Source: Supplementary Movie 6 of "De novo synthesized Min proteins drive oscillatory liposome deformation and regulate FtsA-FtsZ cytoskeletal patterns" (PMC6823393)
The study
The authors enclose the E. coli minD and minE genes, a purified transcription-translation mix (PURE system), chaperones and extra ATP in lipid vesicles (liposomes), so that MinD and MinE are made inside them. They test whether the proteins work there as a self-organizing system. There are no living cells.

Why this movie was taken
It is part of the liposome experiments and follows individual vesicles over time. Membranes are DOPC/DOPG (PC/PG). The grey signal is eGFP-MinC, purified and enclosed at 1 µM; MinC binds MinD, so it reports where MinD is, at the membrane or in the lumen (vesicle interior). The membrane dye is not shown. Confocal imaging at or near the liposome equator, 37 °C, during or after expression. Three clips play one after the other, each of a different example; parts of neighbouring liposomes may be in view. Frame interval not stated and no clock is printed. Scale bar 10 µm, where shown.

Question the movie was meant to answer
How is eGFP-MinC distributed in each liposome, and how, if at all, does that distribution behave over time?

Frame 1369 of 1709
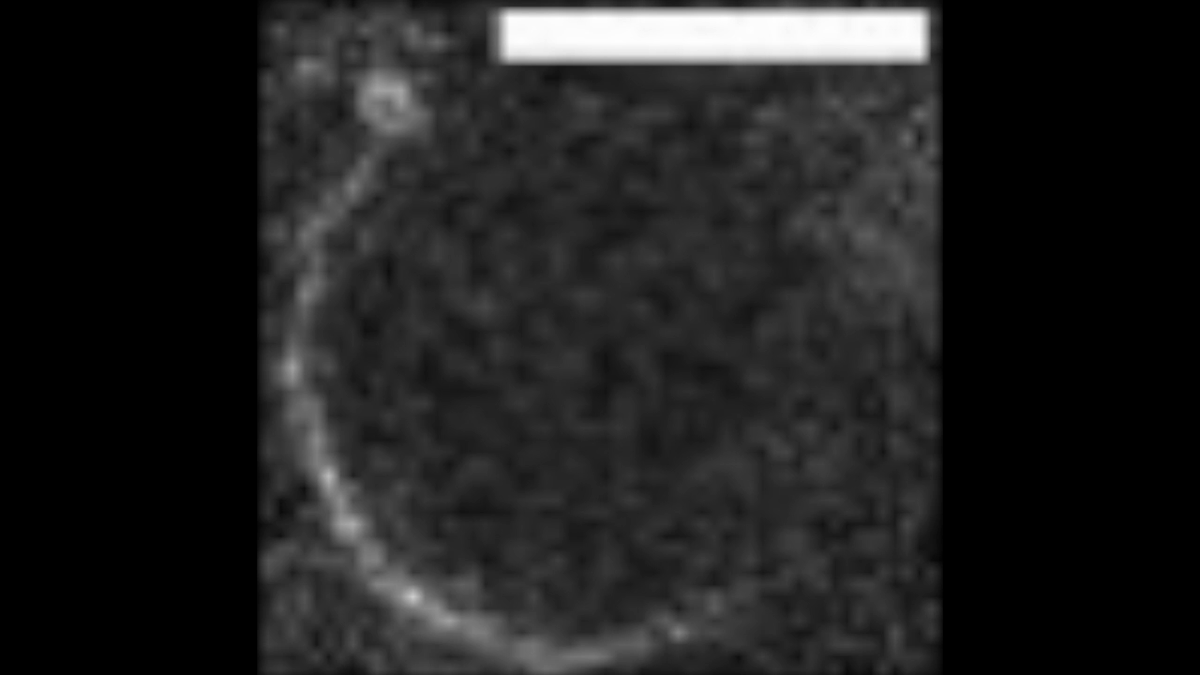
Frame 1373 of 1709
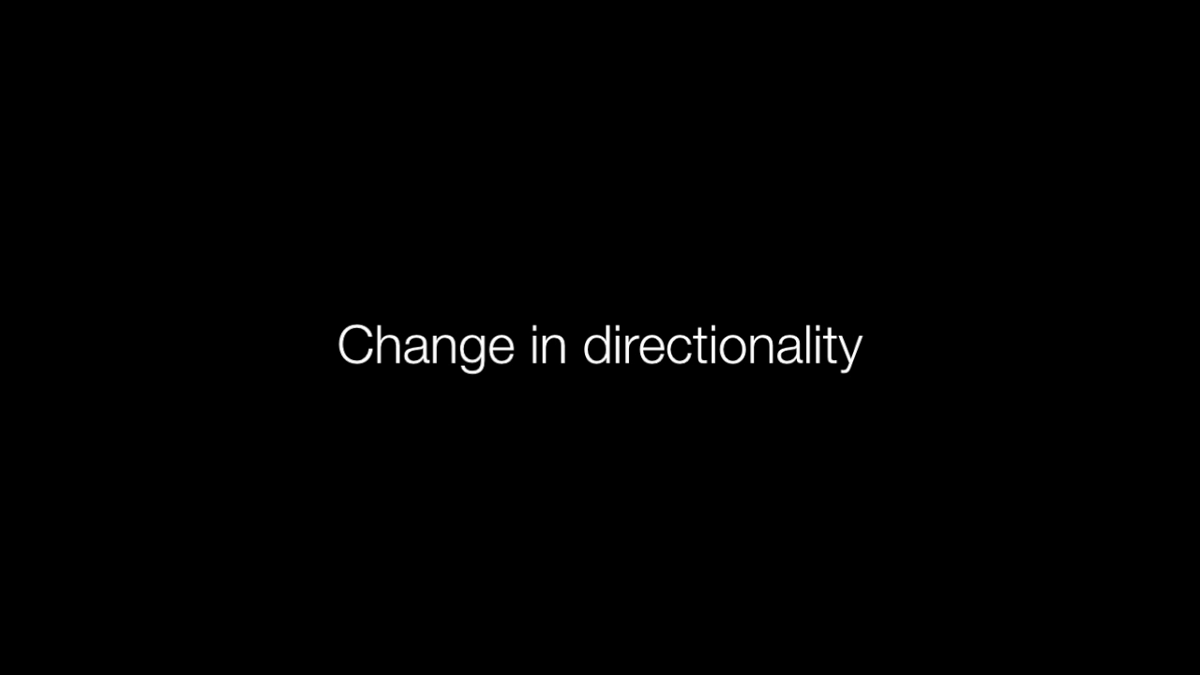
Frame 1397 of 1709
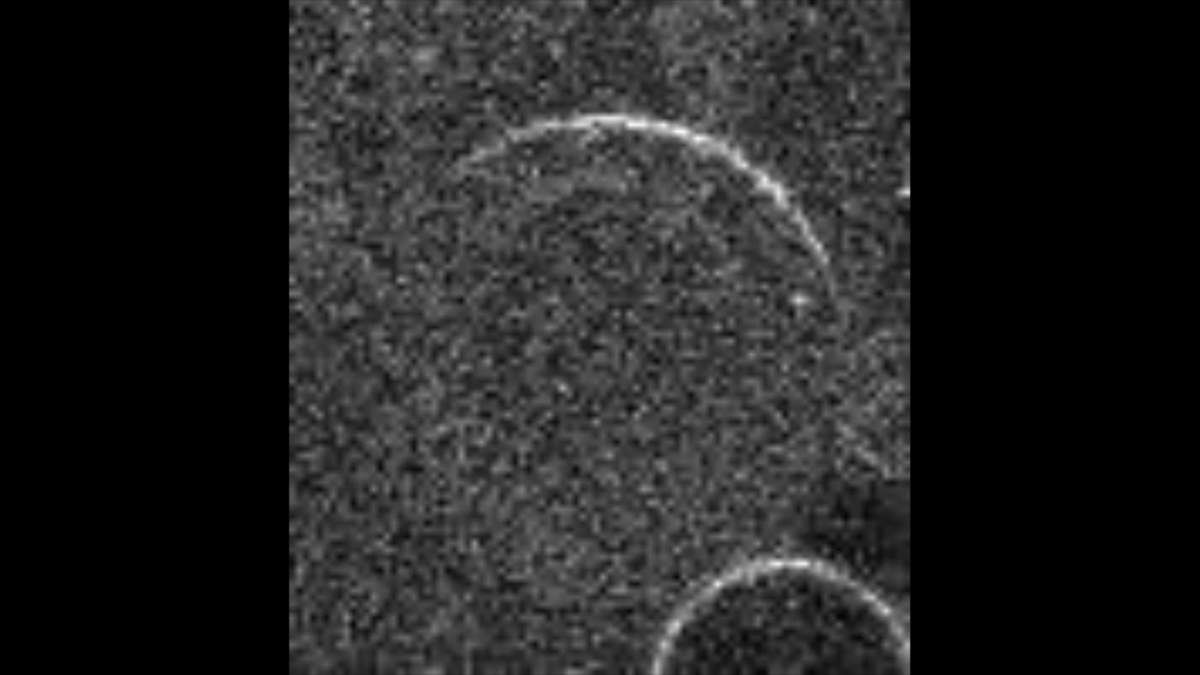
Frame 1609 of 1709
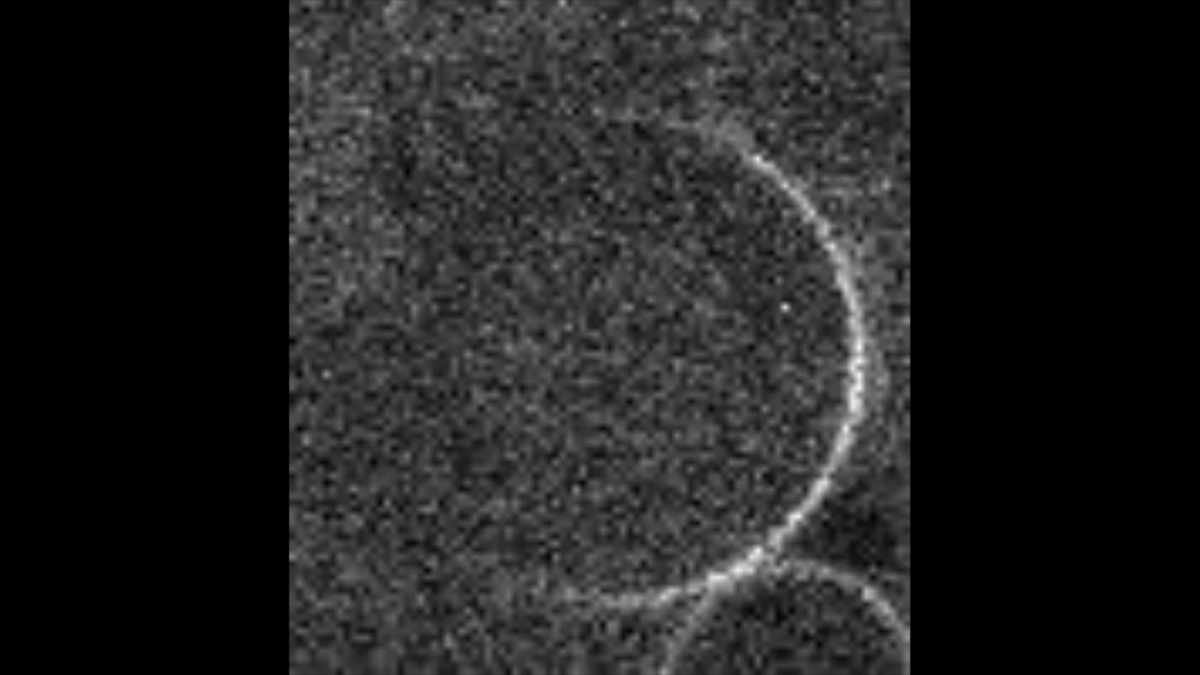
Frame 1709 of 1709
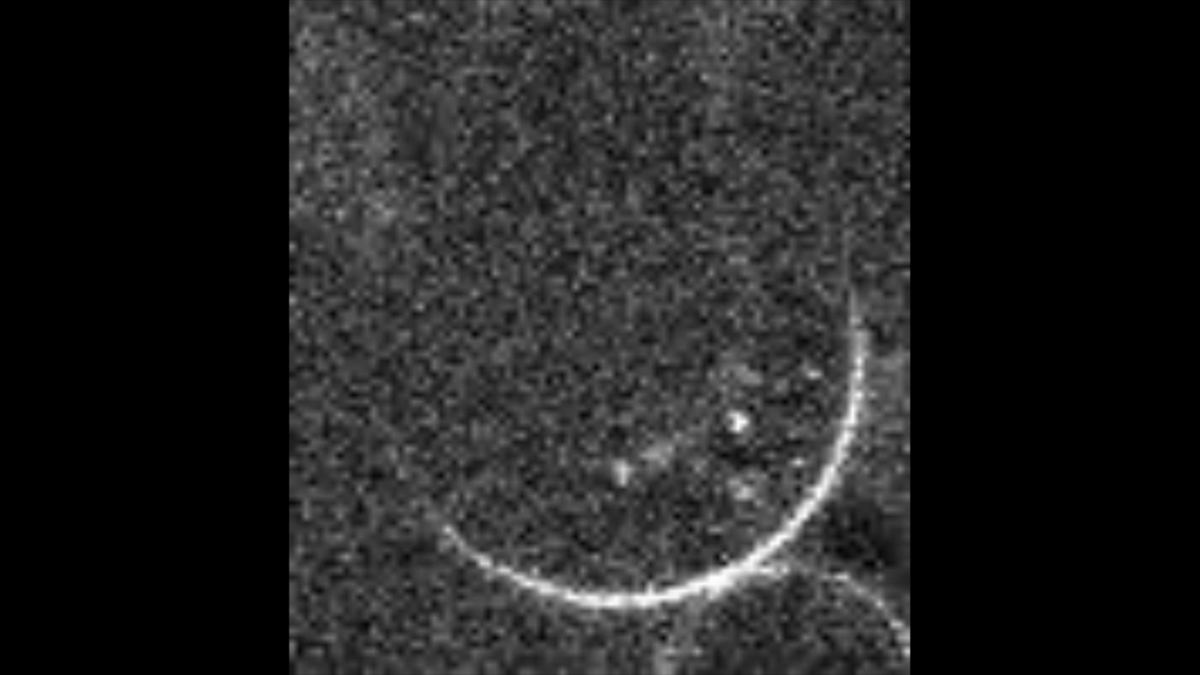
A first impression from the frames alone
The inner vesicle acts as a second membrane sink, and its loading precedes both disruptions of the outer wave. Seen: the inner ring loads strongly around 1468 while the outer arc is on the far side of the base. My notes record that the outer rim then nearly empties before MinD reappears at the top. The inner membrane loads again (faint arc at 1564) on the side facing the outer arc, just before the outer arc turns back near 1565-1590. Inference: the inner membrane's outer face may compete for MinD in the shared annulus, starving or resetting the outer front, so nested geometry might cause loss or reversal of direction. Against this, the inner membrane also carries an arc at 1660 while the new circuit continues. Established: Min pattern mode depends on the ratio of membrane area to bulk volume, and an inner vesicle changes both.

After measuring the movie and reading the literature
Inner vesicle sometimes takes Min from outer membrane
In an artificial cell that holds a second vesicle, bacterial Min proteins coated the inner vesicle five times, and in one of those five the outer membrane emptied almost completely and then refilled on its opposite side; whether this makes the circling wave reverse was not shown.

First, what failed. The reader proposed that an inner vesicle draws MinD away from the outer wave and so disrupts and reverses it. The causal test, comparing reversals in liposomes with and without inner vesicles, cannot be run here: there is one reversal in one liposome. The counts available are unfavourable. Reversal followed 1 of 5 inner loadings in this liposome and 0 of 4 loadings of a small vesicle in Movie 5's circling liposome.

What is seen is still striking. The third liposome of Movie 6 contains a second vesicle, a little over half its diameter, that stays in focus. It loads five times, three times strongly. In the strongest episode its ring begins to fill two or three images before the outer arc declines; the outer ring then nearly vanishes, and within a few images the inner ring clears and the outer lights up on the opposite side. That complete exchange happened once in five. In the other two strong episodes the outer rose or held steady while the inner loaded. The more regular feature is the return: in all three strong episodes the outer ring gained as the inner unloaded, and in neither weak one. Without the strongest episode the frame-to-frame opposition falls from r = -0.54 to -0.16.

The source of the inner signal is probably the fluid between the membranes. That annulus darkens when the outer ring loads, while the inner lumen does not; and the inner lumen does not darken when the inner ring is full, though supplying it would have used most of its signal. Inner and outer arcs also face the same way, which suggests a shared patch of released MinD as much as competition.

One other liposome, Movie 5's pole-to-pole clip, shows alternation between the outer cap and what looks like an enclosed vesicle: 5 of 8 loadings alternate and 3 are in phase. Correlation is -0.09 early, -0.71 later and -0.42 overall.

Untested are the mechanism, outer signal moving out of the single optical section, and, without membrane dye, the exact topology.

The paper plots the reversal along the outer circumference only (Fig. 4b). Figs 3 and 5 and Supplementary Figs 8-10 do not measure an inner vesicle. The nearest opened work shows membrane-to-membrane Min oscillation between facing flat membranes (PMC8175580). What is left as new is a nested, closed geometry, in two liposomes at most. A z-stack with membrane dye, and counts across many nested and simple liposomes, would decide it.

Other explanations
1. Reversal is a spontaneous change of pattern on the outer membrane, with the inner vesicle following it (about 65% for the reversal). For: inner and outer arcs share an angle; E5 is of similar size and changes nothing; the inner ring is nearly empty at the turn; 0 of 4 in Movie 5's circling clip. Against: in E2 the inner leads the outer fall by 2-3 images.
2. Both membranes respond to one shared rise and fall of free MinD, without the inner starving the outer (about 35% for E1, E3-E5). For: same angle; outer rising or flat during loading in E3 and E5. Against: E2.
3. Separate oscillator in the inner vesicle's own lumen (about 8%). Against: no loss of inner-lumen signal; angle matches the outer arc. Haze would have to hide about 65 units.
4. Focus change (about 3%). Against: constant radius and steady position.
5. Outer signal moving out of plane during E2 (about 20% as a contribution). Not excluded by a single section; total equatorial signal is not conserved (both rings low at f1516-1531).
6. Before the change the outer pattern is a shuttle on a 311/132-degree axis and only later true circling, so 'reversal' may be shuttle to circling (about 50%; compatible with the above).

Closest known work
PMC8175580 (opened at passages) is the nearest: Min patterns on two facing flat membranes are in phase at low chamber height, in antiphase by membrane-to-membrane transport at about 21-30 um, uncoupled at larger heights. Same: two membranes exchange Min through shared bulk and can load in turn. Left as new: a closed, nested geometry with unequal curved membranes and a gap of about 3.3 um (inferred from Fig. 4b's 50 um circumference), seen in one liposome, plus one alternating two-compartment liposome in Movie 5.
PMC9177070 (opened at passages): spontaneous changes between standing, traveling and pulsing Min waves in single droplets; no nested membrane in the passages returned.
PMC6823393 (source, opened): directionality change without an account of the inner vesicle.
PMC7986748 and PMC9883515 (search abstracts only, not opened): MinDE deforming flat vesicle stacks; bulk flow setting Min wave direction.
Searches on nested or multicompartment vesicles and internal membranes found no Min study of a vesicle inside a vesicle.

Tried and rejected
Regular sink: not supported outside E2 (outer falls in 5 of 10 loading steps; r = -0.16). Reversal as a regular result of inner loading: 1 of 5 here, 0 of 4 in Movie 5's circling clip; a brief angle dip at f1897-1925 there comes after the vesicle has emptied and the signal is fading. Inner-lumen source rejected by mass balance. Focus rejected by constant radius. Repeated images: only f1663/1666. Absolute-level lag correlation gave no clean lead. In Movie 5's pole-to-pole clip the opposition is absent in the early part (r = -0.09, 51 images), strong later (r = -0.71, 96 images) and -0.42 overall; the 997-frame split was chosen after viewing. One montage failed and was rerun.

